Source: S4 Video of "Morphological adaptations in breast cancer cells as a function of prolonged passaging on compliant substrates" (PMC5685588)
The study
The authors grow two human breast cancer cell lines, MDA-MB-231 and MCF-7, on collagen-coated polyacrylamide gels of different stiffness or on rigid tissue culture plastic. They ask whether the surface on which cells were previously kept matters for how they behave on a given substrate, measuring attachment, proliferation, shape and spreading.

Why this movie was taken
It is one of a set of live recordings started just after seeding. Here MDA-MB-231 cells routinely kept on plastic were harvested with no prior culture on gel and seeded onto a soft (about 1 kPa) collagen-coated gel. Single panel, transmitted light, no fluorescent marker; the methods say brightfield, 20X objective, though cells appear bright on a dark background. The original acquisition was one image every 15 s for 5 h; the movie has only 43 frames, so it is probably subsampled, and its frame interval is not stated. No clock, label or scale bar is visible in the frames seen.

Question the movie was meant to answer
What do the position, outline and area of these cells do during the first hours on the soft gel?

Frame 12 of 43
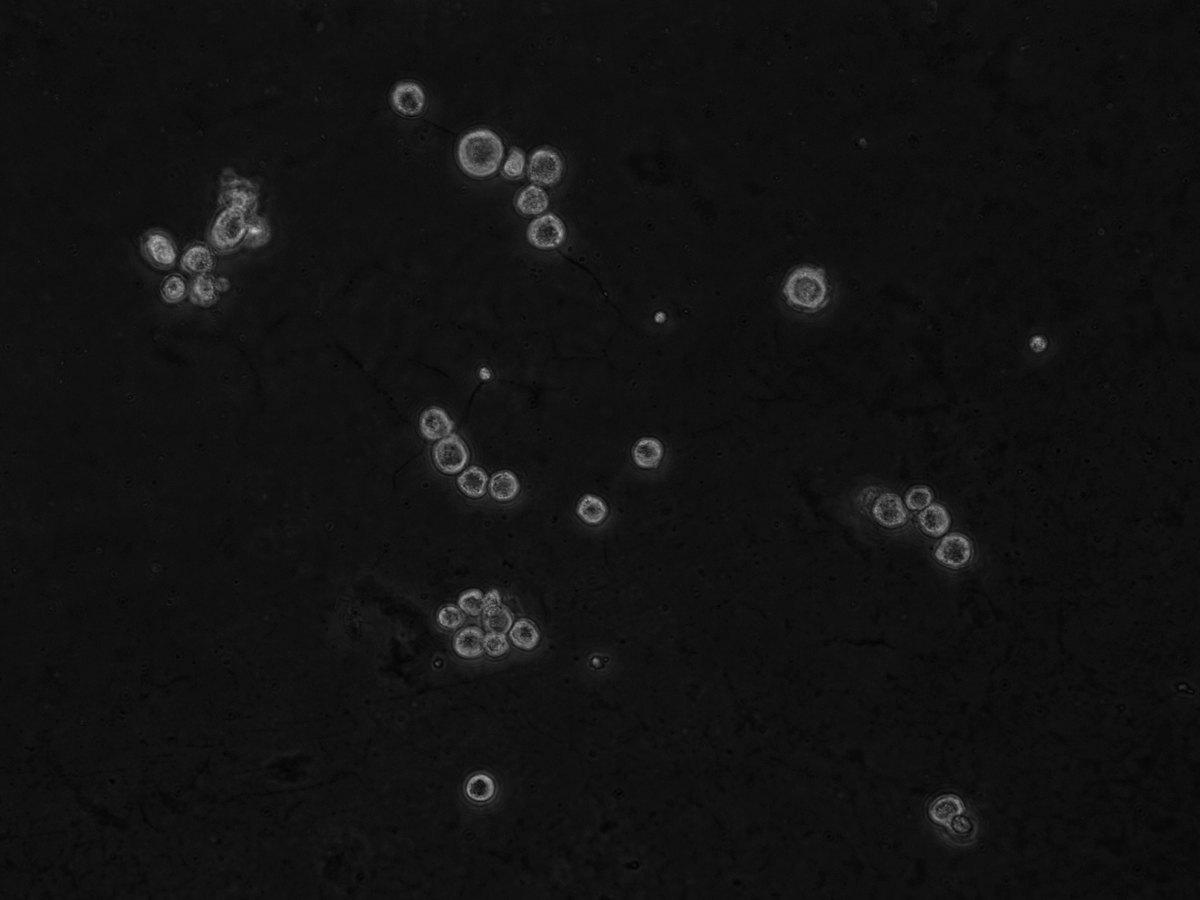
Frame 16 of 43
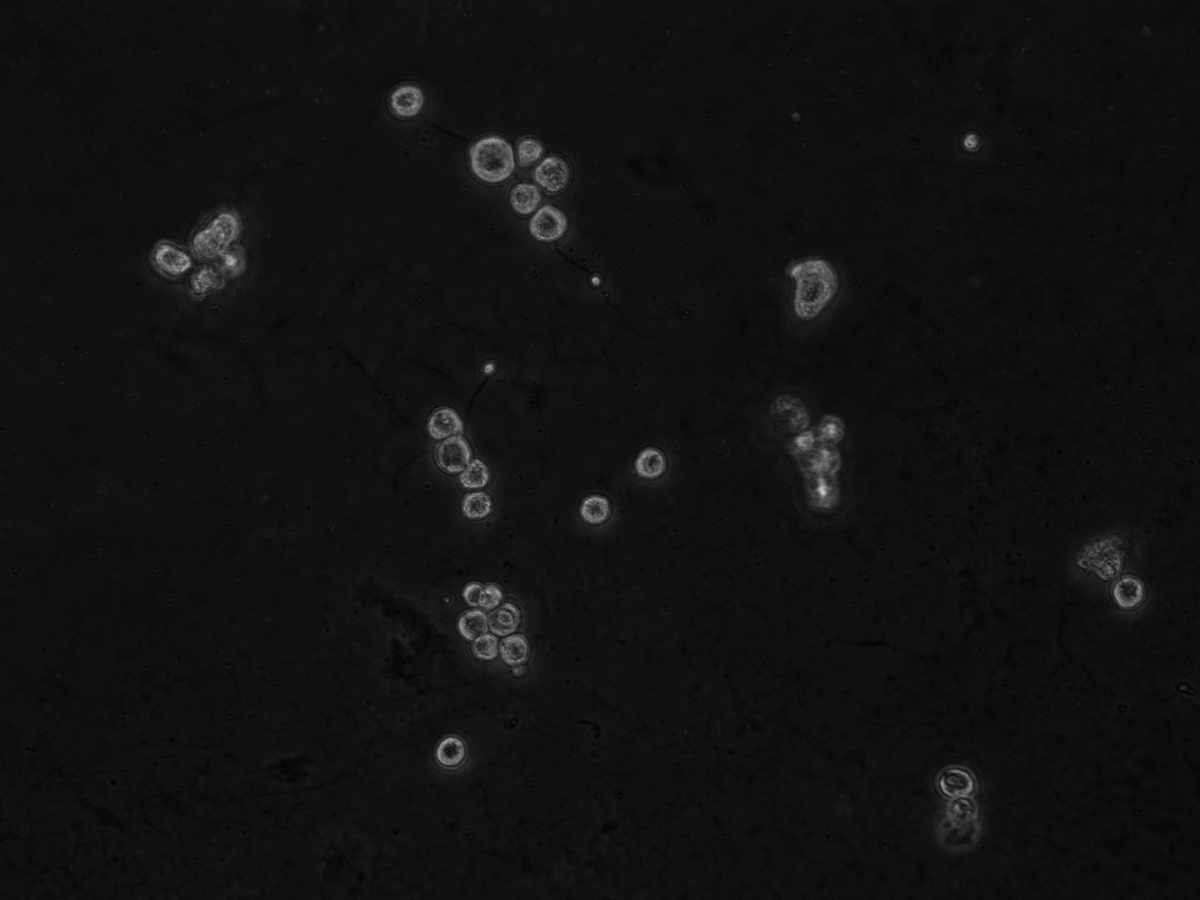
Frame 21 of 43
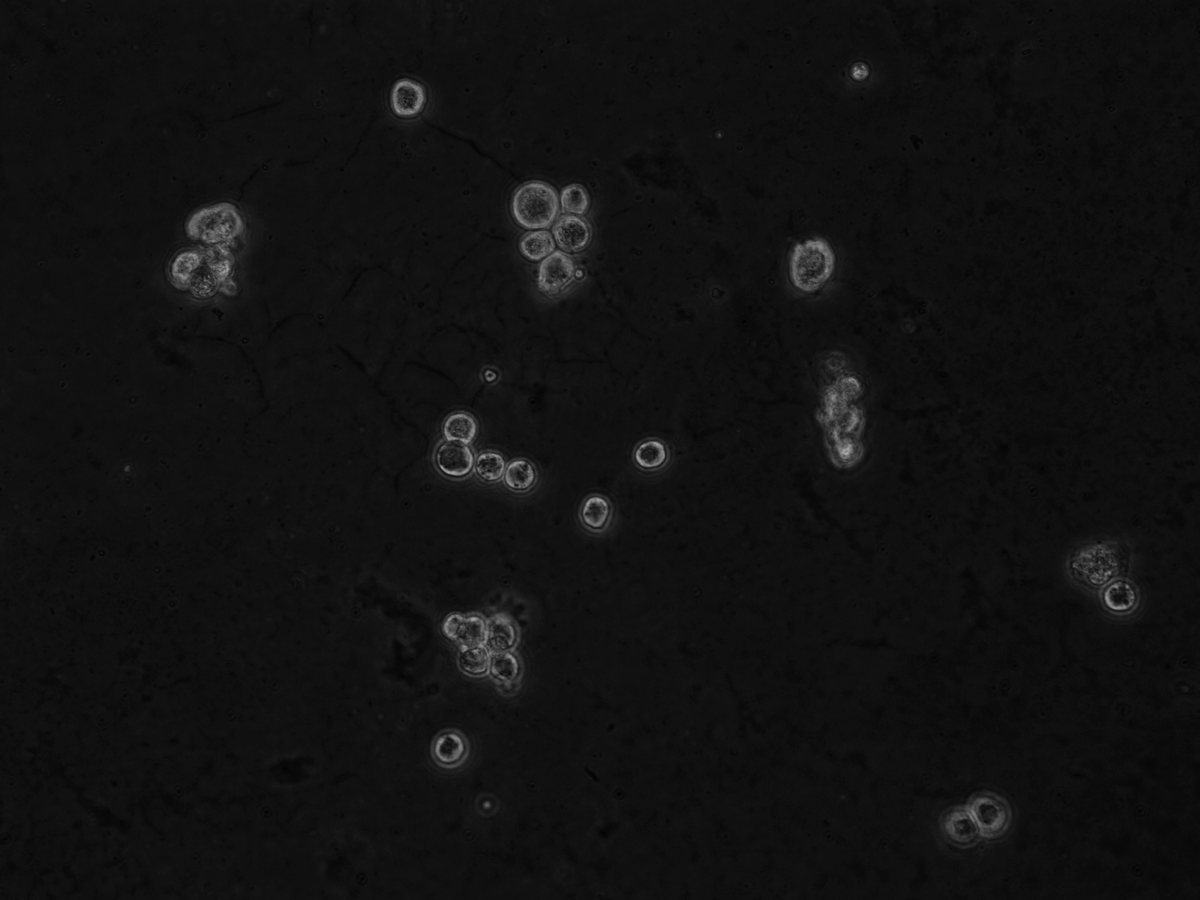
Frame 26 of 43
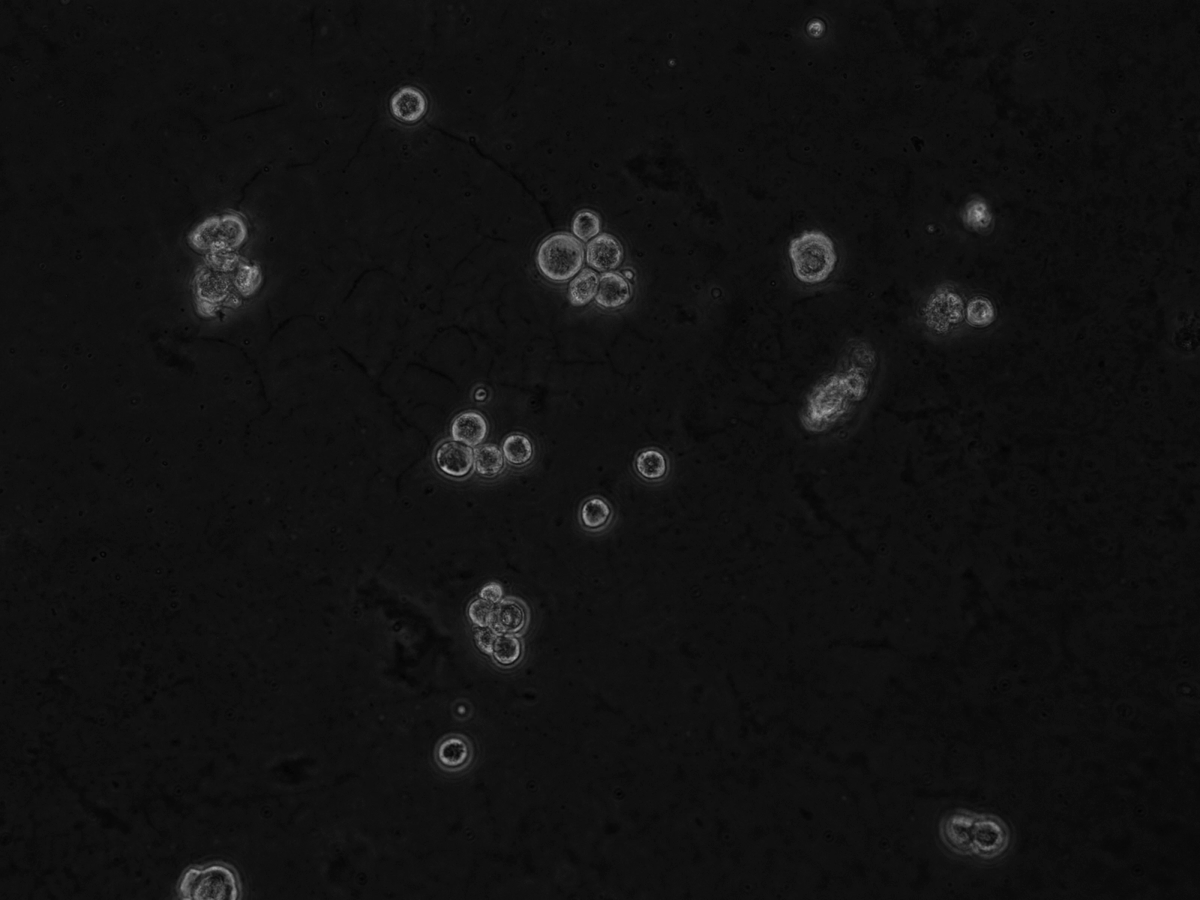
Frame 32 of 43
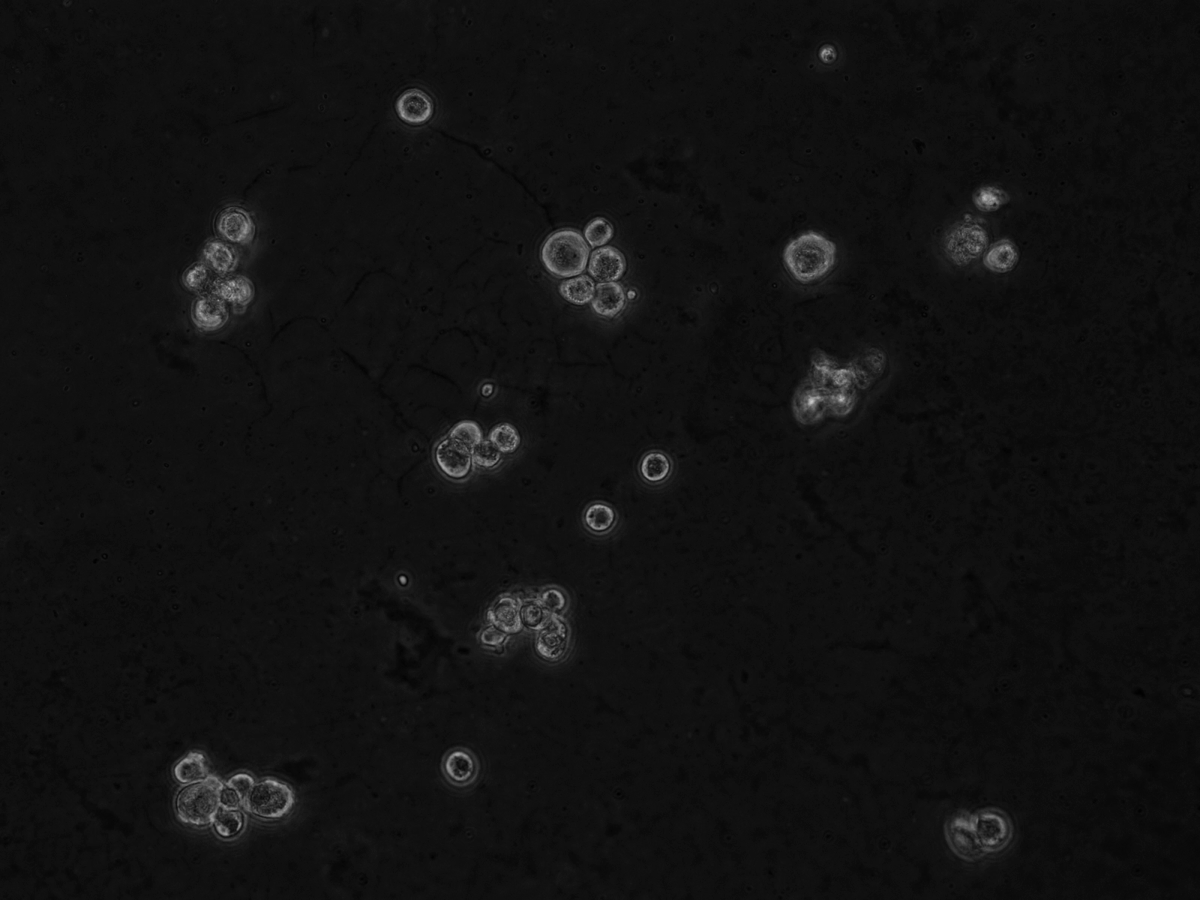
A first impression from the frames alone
A particle creeps down a dark line into the central group while a free particle passes the other way. Seen: the particle arrives at the far end of the line by about frame 11, barely moves for about twenty frames, then shifts along the line toward the group, mainly between frames 33 and 37, and touches it by about frame 41. At nearly the same time (frames 34-40) a free particle crosses the left side toward the upper left. The central cells repack in this same interval. A second particle-on-a-line approach in one field makes coincidence less comfortable. Inference: the cells may pull on a collagen strand or a thin membrane tether bearing debris; a groove plus local flow could also do it.

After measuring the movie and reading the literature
A speck shuttles along a surface line
On a soft gel freshly seeded with breast cancer cells, one small speck moves to and fro along a dark surface line for about twenty frames, then shifts towards a group of cells and ends up touching them, with no measurable lasting shift of the line; what moves the speck is unknown.

Not tested: what the line is made of, what pushes the speck, and whether the line moves while the speck covers it (frames 12-34). The claim concerns one speck on one line.

Freshly seeded MDA-MB-231 cells on a 1 kPa gel stay round and debris drifts among them. One speck arrives beside the upper end of a dark line in frame 11 and touches the central cell group by frames 41-42. After drift removal its steps are four times longer along the line than across it (6.4 against 1.5 px, 28 steps), and it keeps to the traced line with SD 2.2 px. Two isolated cells also exceed the isotropic null, with a ratio of 2.2, so some anisotropy is general; the speck's is about twice as strong and follows the line.

It does not rest and then creep. It moves about 21 px towards the cells by frame 24, returns about 16 px by frame 28, and has 15 steps towards against 13 away. Its net 41 px is near the 34 px expected with random signs. The one large step, 19 px between 34 and 35, comes as focus returns. It then retreats about 9 px after frame 37, and a cell rises to meet it. The free particle does cross to the upper left.

The line predates the speck and belongs to a wide network. Before and after the passage its junction lies within about 0.7 px of the background, while the speck has moved 40-50 px; a patch at the lower left of the group is off by about 1 px, at low correlation. This argues against a strand being reeled in, but not against transient stretch or an unseen tether.

The best reading is debris loosely held on a fixed strand, seam or crease, nudged by the medium, then caught on contact. The driver is inferred: no common flow was shown, since correlations with nine objects are weak. Bundled collagen coatings are known, and branched residue also occurs in the S1 movie. A second speck on the upper line has too few steps to count.

The paper passages and Figs 8, 9 and 11 report spreading and clustering, not specks or lines. Random then directed particle motion is known for virus on actin protrusions. Interest is low: confinement is clear for one particle; a pull by cells is not shown.

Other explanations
1. Cells reel in the strand with the particle: about 6%. For: net movement is towards the cells, contact follows. Against: junction within about 0.7 px of background before and after 40-50 px of particle travel; large reversals. Not measured in 12-34, so transient elastic line motion stays open; about 1 px near the group is not excluded.
2. An unseen membrane tether or protrusion lying along the line: about 12%. For: one-dimensional motion, the 34-37 run, a cell bulging towards the particle in 39-42. Against: reversals for 21 frames, retreat after 37, no protrusion resolved. No membrane or actin marker, so it cannot be tested here.
3. Debris on its own loose thread (mucus, DNA, collagen) swinging in the medium: about 12%. For: reversals. Against: its path follows the visible line, SD 2.2 px; but offsets of up to 5 px leave room.
4. Drift, focus or splicing artefact for the whole observation: about 2%. Drift is about 0.4 px per frame. The refocus in 33-35 may still inflate the largest step.

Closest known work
Nearest for the motion: PMC2518865 (opened, passages). HPV-16 particles on HeLa filopodia and retraction fibres show nearly one-dimensional random motion or directed transport (2.2 um/min, actin retrograde flow) and can switch from random to directed. Same: particle confined to a line, random then towards the cell. Differs: 55 nm virus, identified actin protrusions, inhibitors; here a far larger speck on a line already present before it arrived.
Nearest for the line: PMC6768796 (opened, passages). Collagen I coatings on glass and polyacrylamide form bundles and fibres in neutral or basic buffer. Same: ordinary candidate for the lines. Differs: no particles tracked.
PMC7345357 (opened, passages): collagen I promotes hepatocyte aggregation on soft polyacrylamide; no particle motion in the passages read.
PMC6689027 and PMC4490561 (not opened, abstracts): filopodia pulled through beads; beads-on-a-string apoptotic protrusions.
Left as new: only one instance of large debris shuttling along a surface line on a soft gel, without a known cause.

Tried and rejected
Kymograph along the line, drift removed: to-and-fro then a step; no moving dark marks seen. Template matching: junction within about 0.7 px, lower-left patch about 1 px off at low correlation; not possible in 12-34. Step correlation with nine objects: weak; tracks of clusters are noisy and the lone bottom cell's track jumps to another object after frame 41. Second particle's ratio of 9.0 rests on 5 steps dominated by its arrival, and no null was run for 5 steps, so it is not counted as a repeat. The first tracker crashed, replaced by; frames 41-43 judged by eye. Pooled blob steps across movies mix linking errors and unknown intervals and are not used. Searches returned no match to this event among titles and openings.

